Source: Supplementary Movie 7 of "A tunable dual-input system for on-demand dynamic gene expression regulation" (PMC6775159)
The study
The authors combine a doxycycline (Doxy)-inducible Tet-On promoter, which controls transcription, with a destabilising domain (DD) that trimethoprim (TMP) stabilises, which controls protein stability. They test this in mammalian cells, including under computer feedback in a microfluidic chip.

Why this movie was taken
It tests set-point control of a signalling protein. Mouse embryonic stem cells carry inducible DD-mCherry fused to constitutively active β-catenin S33Y. They were pre-induced with Doxy (1000 ng/mL) and TMP (100 nM), which continued through a 120 min calibration. From time 0, a relay controller gives Doxy/TMP if fluorescence is below the reference and plain medium if above. The reference is 50% of the calibration mean. Top left: cell image, probably transmitted light (unlabelled). Top right: fluorescence image, presumably mCherry, with clock. Middle plot: normalised cell fluorescence (red) and reference (blue). Bottom plot: Doxy/TMP input (black). One frame per 60 min, -120 to 1260 min; no scale bar.

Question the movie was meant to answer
How does fusion-protein fluorescence behave relative to the set-point under this control, and what do the cells look like meanwhile?

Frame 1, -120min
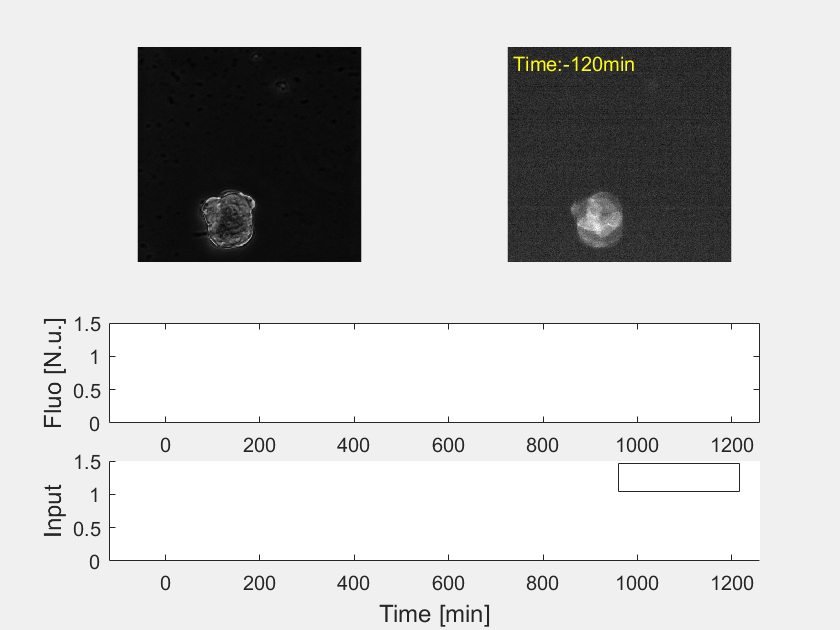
The mouse embryonic stem cells are growing as one small, compact colony with tightly joined cells, and they are already making the DD-mCherry-β-catenin S33Y fusion. Two drugs set its level. Doxy lets the Tet-On transactivator drive transcription, while TMP binds and folds the destabilising domain, sparing the protein from the proteasome. The S33Y mutation removes a phosphorylation site that normally helps mark β-catenin for destruction, so the DD should provide the main route for rapid removal. Washing out both drugs should stop new synthesis and expose existing protein to degradation; restoring them requires transcription, translation and mCherry maturation, so recovery should lag.

The colony is now in the induced state, at the start of calibration: mCherry signal stands well above background, confirming that the fusion accumulated during pre-induction. Its level is uneven, with brighter central patches and dimmer edges, and a small cell at the upper right margin shows little signal. This probably combines cell-to-cell differences in expression with colony thickness. Brighter bands could be β-catenin at cadherin junctions, but overlapping cells would look similar at this resolution. The plots are still empty; the relay will later test whether this pool can be brought to half its calibration mean and held there.

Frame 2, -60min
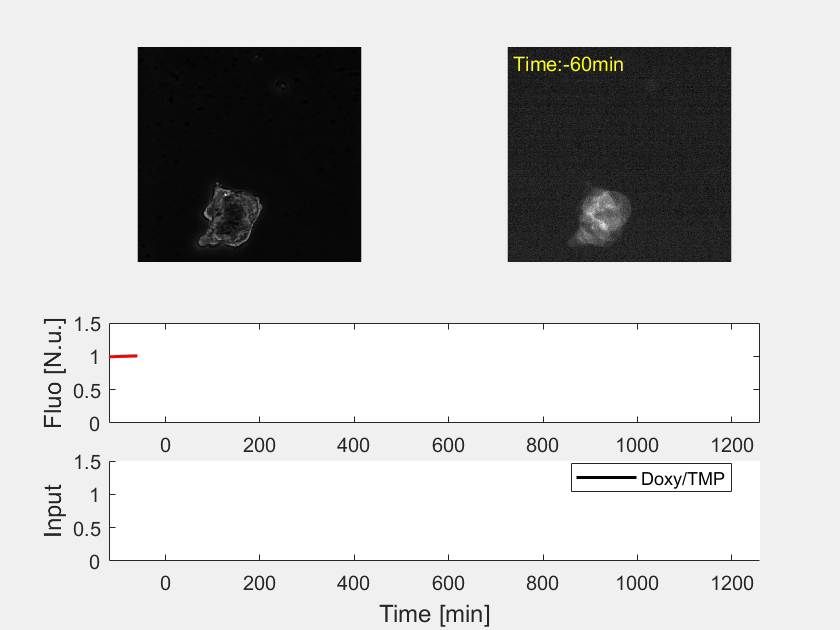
The colony is holding its fusion-protein pool steady while its cells move. Normalised mCherry stays at about 1 across the hour, with at most a negligible rise. Values near 1 are expected, because the trace is scaled to the calibration mean, but its flatness suggests that with Doxy and TMP still supplied, new synthesis roughly balances degradation and dilution by growth. Two time points cannot prove a true steady state.

The colony itself remodels: its smooth, rounded outline becomes angular, the bump on its upper left is no longer distinct, and a dimly fluorescent protrusion extends from its lower left. Edge cells are probably spreading on the substrate through actin-driven protrusion, while cell-cell adhesion keeps the group together. The bright mCherry bands have also rearranged, as expected if cells shift and carry their contacts with them, though changing overlap would do the same. Such motility is common in embryonic stem cells, so it cannot be attributed to β-catenin S33Y here.

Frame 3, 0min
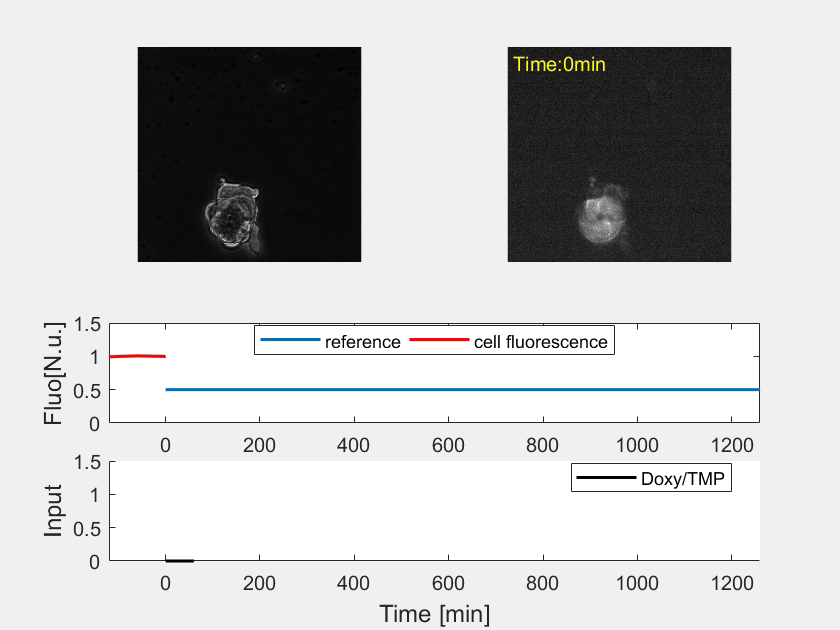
The colony reaches the end of calibration still fully induced, and the relay now withdraws both drugs. Normalised mCherry has stayed near 1 across three time points, which strengthens the case that synthesis roughly balanced loss while Doxy and TMP were present. Because this is twice the 0.5 reference, the input is set to 0 for the coming hour. No decline is visible yet, so this frame is the pre-washout baseline. From here, newly made and existing fusion protein should lose TMP protection as the drug leaves the cells, while transcription should fade more slowly as Doxy washes out and remaining mRNA decays.

Meanwhile, the colony's lower-left protrusion has retracted, its core has rounded up, and dim extensions or cells now project from the top and lower right. Edge protrusion is therefore reversible and shifts around the colony within an hour. The dim periphery beside a bright core may reflect thinner cells as much as lower expression. These shape changes precede any effect of drug removal.

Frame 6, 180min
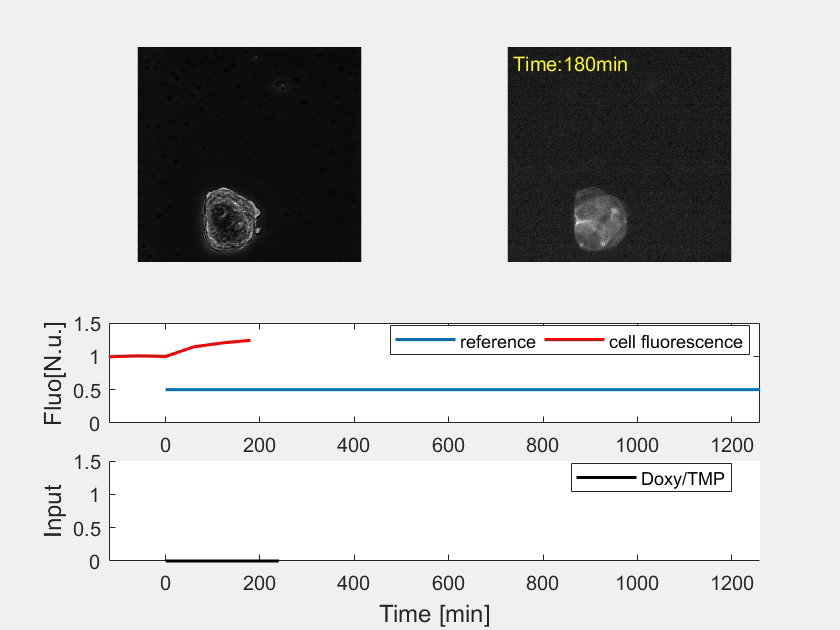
The colony keeps gaining fusion-protein signal for three hours after drug withdrawal, so the washout is not yet producing net loss. Normalised mCherry climbs from about 1 to 1.24, fastest in the first hour and then slowing, while the relay holds the input at 0 throughout. My earlier expectation of rapid removal now looks too simple. Probably residual Doxy and TMP, translation of remaining mRNA and maturation of mCherry already made still outweigh degradation; the slowing fits these sources running down. The colony also pulls in its dim extensions, which can raise the average. Repacking alone is not enough, though: the mCherry-positive area grows by about a tenth and the summed, background-corrected signal by about a fifth, whereas cells that merely pack together should leave that sum unchanged.

By 180 min, bright thin lines and spots outline darker, rounded cell areas, strengthening the case that some fusion sits at cell-cell contacts. In other cells, cadherin-bound β-catenin is more stable than the free pool (PMC3166074), so a junctional pool may resist clearance here, though this movie cannot separate the two.

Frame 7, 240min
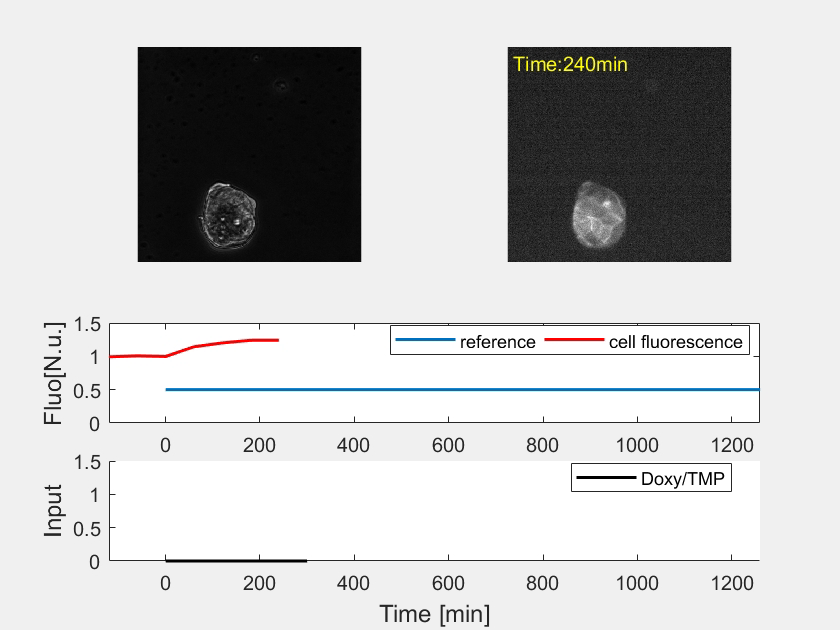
The colony's fusion-protein pool has stopped growing: normalised mCherry stays at about 1.24 over this hour, so gains and losses now roughly cancel four hours after both drugs were withdrawn. This fits leftover mRNA and immature mCherry running down until degradation and dilution catch up, although one flat hour could also be a pause. The level is still about two and a half times the reference, so the relay keeps Doxy and TMP off. The image looks brighter, but its background has risen too, so this probably reflects display scaling rather than new protein.

The cells keep rearranging within a compact, now more oval colony, and a dim bulge persists at its top. The bright band at the left edge is gone, while thin branching lines now meet between cells in the lower half. Such a network resembles cell-cell contacts, further supporting a junctional pool of the fusion, and its remodelling suggests that cells exchange or reorient contacts without the colony coming apart.

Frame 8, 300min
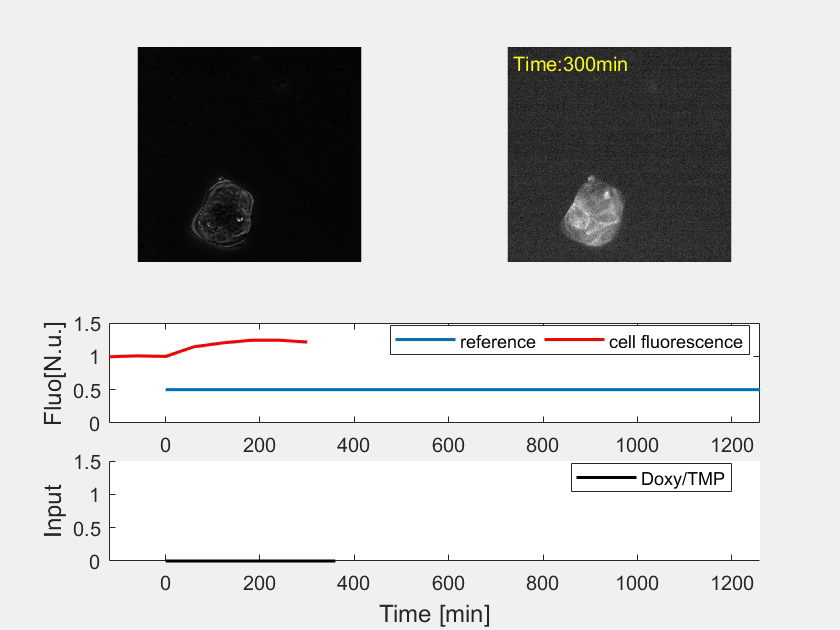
The colony spreads this hour, which thins its fusion signal without evidence that protein is being lost. Normalised mCherry dips from about 1.24 to 1.22, its first fall since the drugs were withdrawn five hours ago. The mCherry-positive area meanwhile grows by about 6%, and the summed, background-corrected signal does not fall. Supply from leftover drug, mRNA or maturing mCherry is therefore still at least matching degradation, and the small dip is best read as the same pool over a larger footprint. At more than twice the reference, the relay keeps Doxy and TMP off.

The cells spread toward the lower left, where a dim rim extends beyond a brightly outlined, rounded cell area, while the top bulge narrows to a small tip. Bright lines still meet between cells across the lower half, so the putative junctional pool persists without fresh drug. That fits slow clearance of cadherin-bound fusion, but the whole pool has not fallen, so selective protection is not shown.

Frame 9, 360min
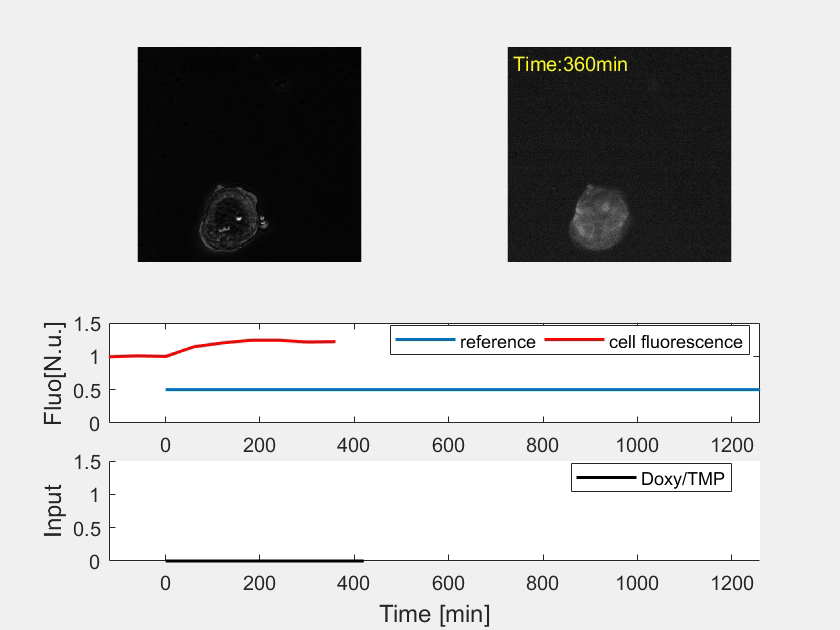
The colony still shows no net loss of the fusion: normalised mCherry stays at about 1.22 over this hour, and its summed, background-corrected signal does not fall either. Six hours after drug withdrawal, supply at least keeps pace with loss, and the relay keeps Doxy and TMP off. Residual drug or mRNA could sustain slow synthesis, or the existing protein, perhaps including a cadherin-bound part, could be cleared slowly; total signal cannot separate these. The colony looks dimmer, but its background and noise shrink in proportion, so this reflects display scaling rather than degradation.

The cells round up into a smoother, more circular group, with the small top tip still present. Lines between cells are fainter and less sharp, which could mean contact rearrangement or a change of focus, so junctional loss is not shown. Small refractile bodies appear at the colony's right edge without clear mCherry signal; they may be blebs or fragments of a dying cell, but attached debris would look similar.

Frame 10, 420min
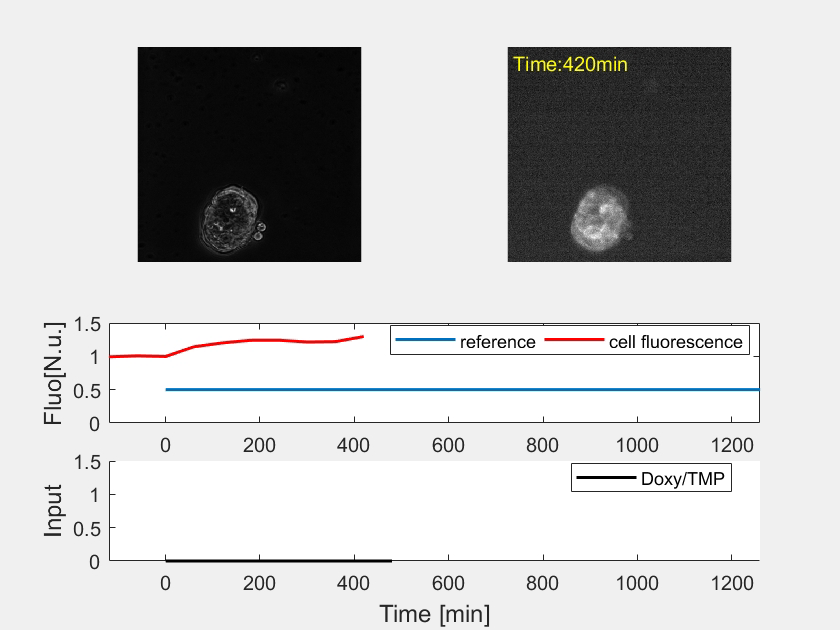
The colony's fusion signal rises again, from about 1.22 to 1.30, seven hours after the relay withdrew Doxy and TMP. This is the highest value so far, and the input stays off because the level remains far above the 0.5 reference. A renewed rise does not fit a simple picture of leftover mRNA and immature mCherry running down. Tighter packing does not explain it: the colony keeps nearly the same area and proportions and loses only its top tip, while the summed, background-corrected signal also edges up, to about 1.4 times its calibration level. Incomplete drug washout or leaky transcription with continuing synthesis is now the simpler explanation, though neither is measured. The image brightens along with its background, so its apparent gain is mostly display scaling.

The bodies at the right edge are now two distinct round spheres, at least one with dim fluorescence, making a cellular origin more likely than attached debris. They are probably extruded cells or large blebs, possibly dying, but neither death nor its cause is shown. Bright patches and bands persist inside the colony, with a dimmer rim at its upper right, so the fusion remains unevenly distributed.

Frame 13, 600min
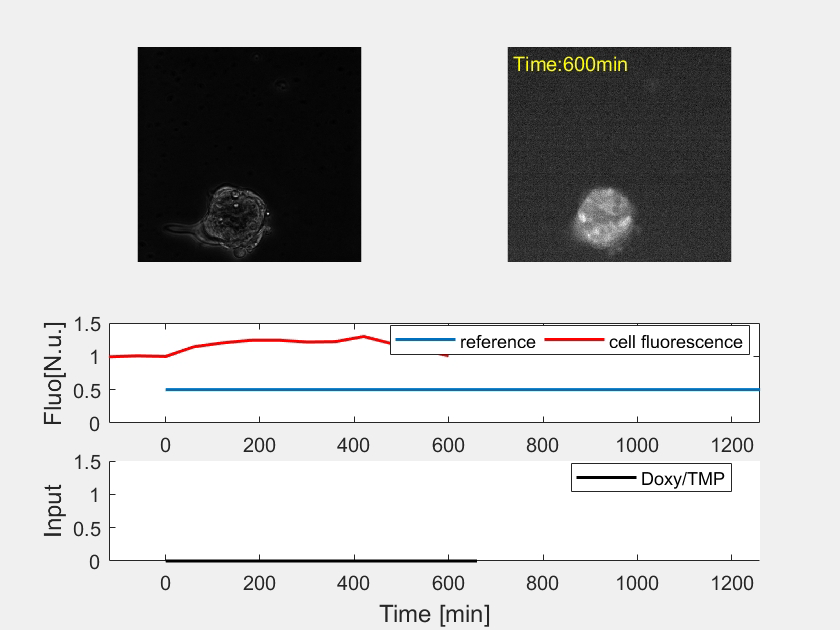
The colony spreads its fusion protein over a larger area, so its signal per area falls without clear loss of the pool. Normalised mCherry drops from about 1.30 to about 1.0 over three hours, its first sustained decline since Doxy and TMP were withdrawn ten hours ago. Over the same time the mCherry-positive area grows by about 7% and the whole outline, with its new dim margin, by about a fifth. The summed, background-corrected signal stays level, near 1.4 times calibration. The decline therefore looks mainly like dilution by growth and spreading and by inclusion of thin, dim cell parts, and it should not be read as a degradation rate. The level is still twice the reference, so the relay keeps both drugs off.

The colony edge sends out a process that starts as a short spike by 540 min and grows into a long, thin extension at the lower left, with little mCherry beyond its base. This is probably an edge cell protruding or migrating. Bright patches now sit at both flanks, so the fusion remains locally concentrated, by junctional retention or cell overlap. The two spheres separate along the margin; by 600 min one round, dim body sits at the lower edge and small refractile bodies remain at the right, so shedding or blebbing continues.

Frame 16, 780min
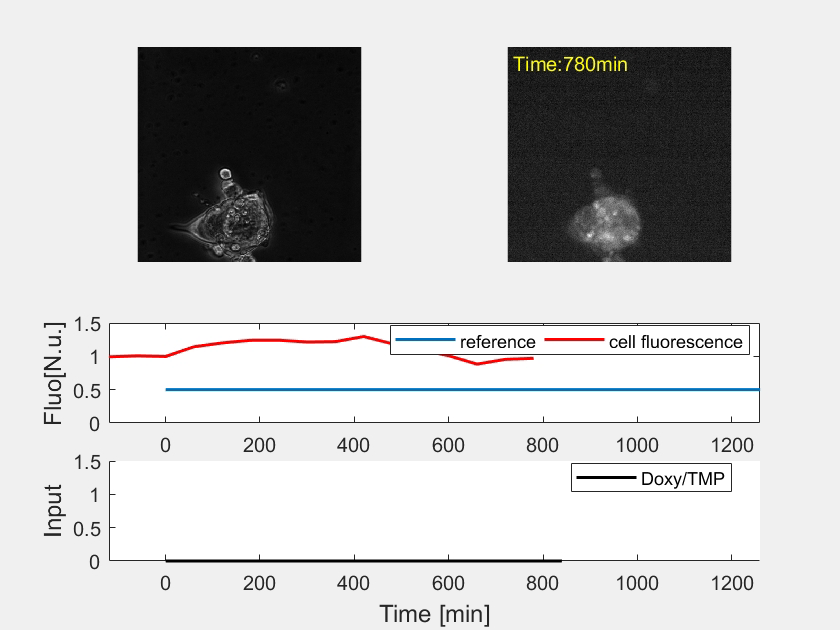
The colony's drop in fusion signal per area ends. Normalised mCherry falls to about 0.88 at 660 min, then recovers to about 0.97 by 780 min, with most of that gain in the first hour. Doxy and TMP stay off throughout, so the controller did not trigger the rise. The mCherry-positive area grows by about an eighth over these three hours, yet the summed, background-corrected signal does not fall; it is level until 720 min and slightly higher at 780 min. The dip at 660 min therefore reflects spreading and dim cell parts entering the measured area more than protein loss. Continued synthesis could offset clearance, but a change of focus or newly visible bodies could account for the last small gain.

The colony reorganises strongly at the same time. The lower-left process reaches farthest at 660 min and then shortens, while cells fill its base and form a broad, tapered lobe with clear mCherry. The flank patches give way to scattered bright spots, perhaps tightly packed cells or contacts. They could also be lysosomes, where mCherry resists proteases and can accumulate after being cut from its partner (PMC10085801).

Small round bodies bud from the margin, one now a refractile sphere on a stalk with dim mCherry. This suggests blebbing or cell extrusion, possibly with death, but neither death nor a role for β-catenin is shown.

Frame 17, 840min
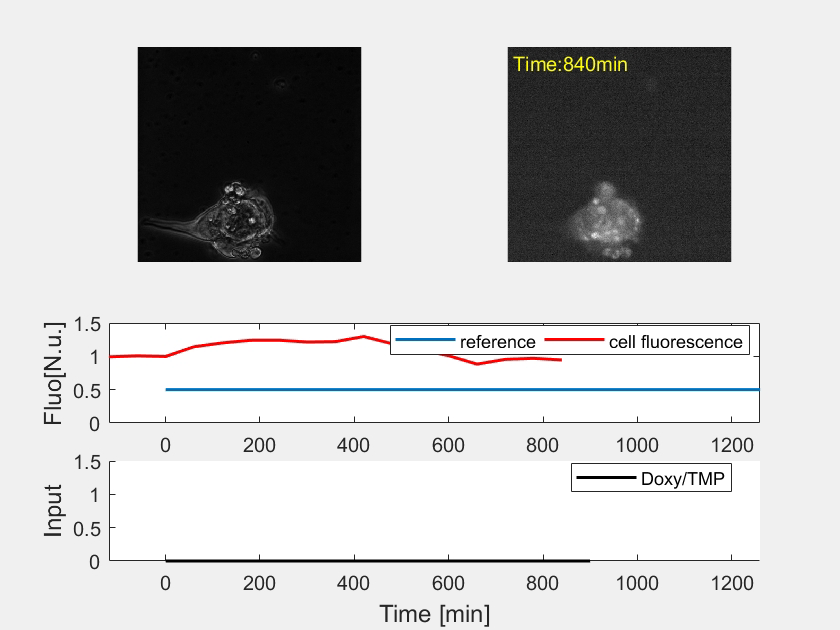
The colony still holds its fusion signal per area near the pre-washout level: normalised mCherry slips only from about 0.97 to 0.95, and the summed signal over the enlarged colony is unchanged, about one and a half times that at calibration. Fourteen hours without Doxy and TMP have not brought the level to the 0.5 reference, so the relay keeps both off. Bright spots persist and multiply inside the colony and along its margin, as expected for a slowly cleared junctional or lysosomal pool, though neither is identified.

The colony is more active at its edges. The left-hand process, which had shortened, lengthens sharply again into a long, paired extension that now reaches the edge of the field, with little detectable mCherry, probably because it is thin; an edge cell may be pulling outward while its base stays attached. The stalked sphere is gone, and a cluster of round bodies now sits against the top, perhaps including it after retraction. These and a second cluster below carry clear mCherry, strengthening the case that they are colony cells or blebs. Multiple clustered spheres resemble apoptotic fragmentation, but rounded, extruded living cells remain possible.

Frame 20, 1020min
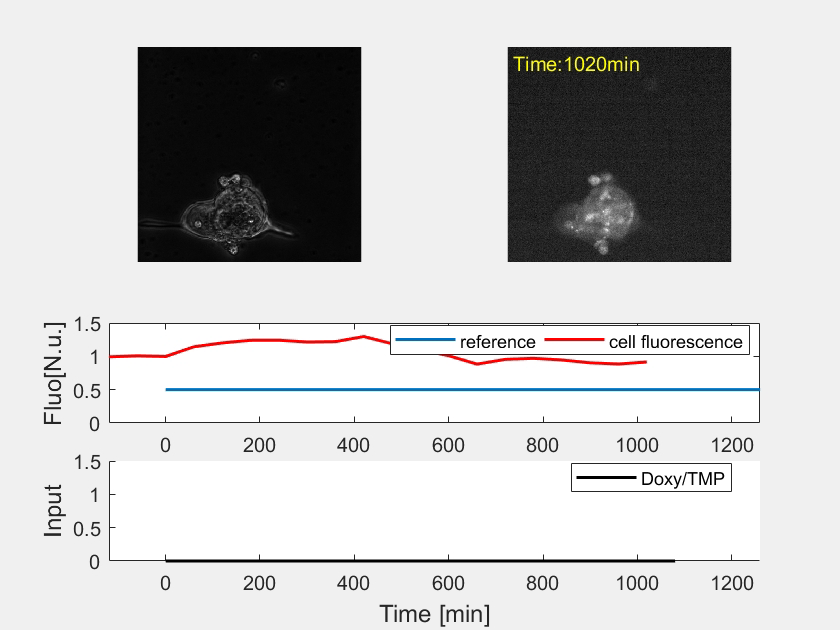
The colony has settled onto a plateau of fusion protein instead of clearing it. Normalised mCherry eases from about 0.95 to 0.88 by 960 min, then returns to about 0.92; it was also 0.88 at 660 min, so net loss over these six hours is negligible. Doxy and TMP remain off, with the level still well above 0.5. Leaky or residual synthesis may balance loss, or mCherry may persist in a slowly cleared compartment. Background does not explain the flat trace: after subtracting it, signal per area is still about that of calibration, over an mCherry-positive area about 1.6 times larger. The signal is now concentrated in small, discrete spots inside the colony, which fits lysosomes or cell fragments better than continuous junctions.

The cells also redistribute. The tapered left side becomes a smooth, rounded lobe with mostly dim mCherry, its long process thins but still runs to the edge of the field, and a spike grows from the lower right, so edge cells probably shift where they protrude. Spheres appear briefly at the right edge, while mCherry-bearing bodies persist above and below, consistent with continuing blebbing or extrusion; death remains unproven.

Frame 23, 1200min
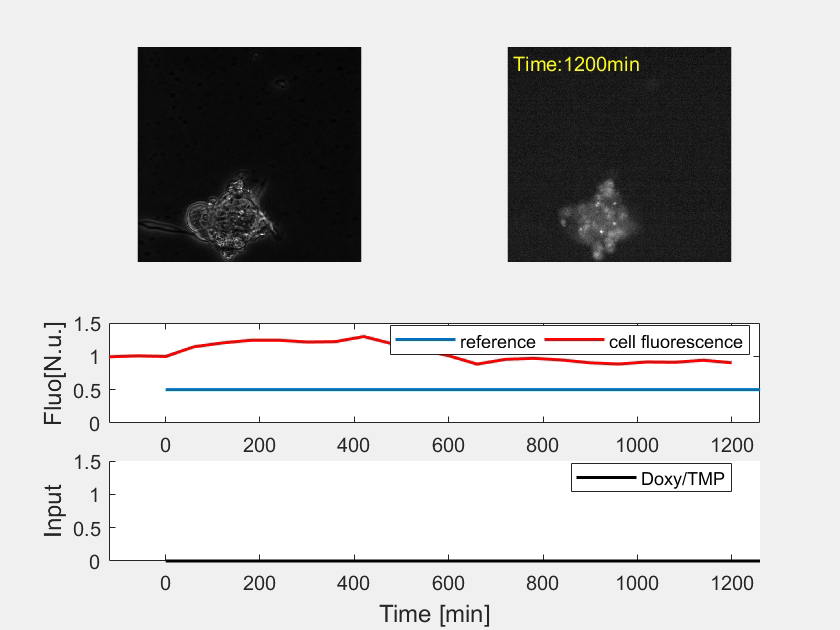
The colony keeps its fusion-protein level on the same plateau while its tissue organisation deteriorates. Normalised mCherry varies only between about 0.90 and 0.95, so even 20 h without Doxy and TMP has not brought it to 0.5, and the relay still withholds both drugs. Growth should help dilute the protein: mouse embryonic stem cells in serum with LIF have a cell cycle of about 11-14 h (PMC6541595). The colony had enlarged earlier in the run, but over these three hours its mCherry-positive area shrinks by several percent, so expansion has stopped and no longer dilutes the signal. Cell loss or contraction could cause this; divisions cannot be counted here.

The colony's smooth outline breaks into a ragged, knobbly one. The lower-right spike is replaced by a round body within the first hour, then protrusions return there by 1200 min as a thin spike, with a fan at the upper right, so some edge cells remain motile. Rounded, mCherry-bearing bodies now crowd the top and bottom, while a smooth, dim swelling bulges at the left. Broad mCherry patches give way to sharper puncta, which favours lysosomes or condensed fragments over intact junctions. Together these changes suggest growing cell stress and probably some apoptosis, but without a death marker neither that nor a β-catenin, drug or imaging cause is established.

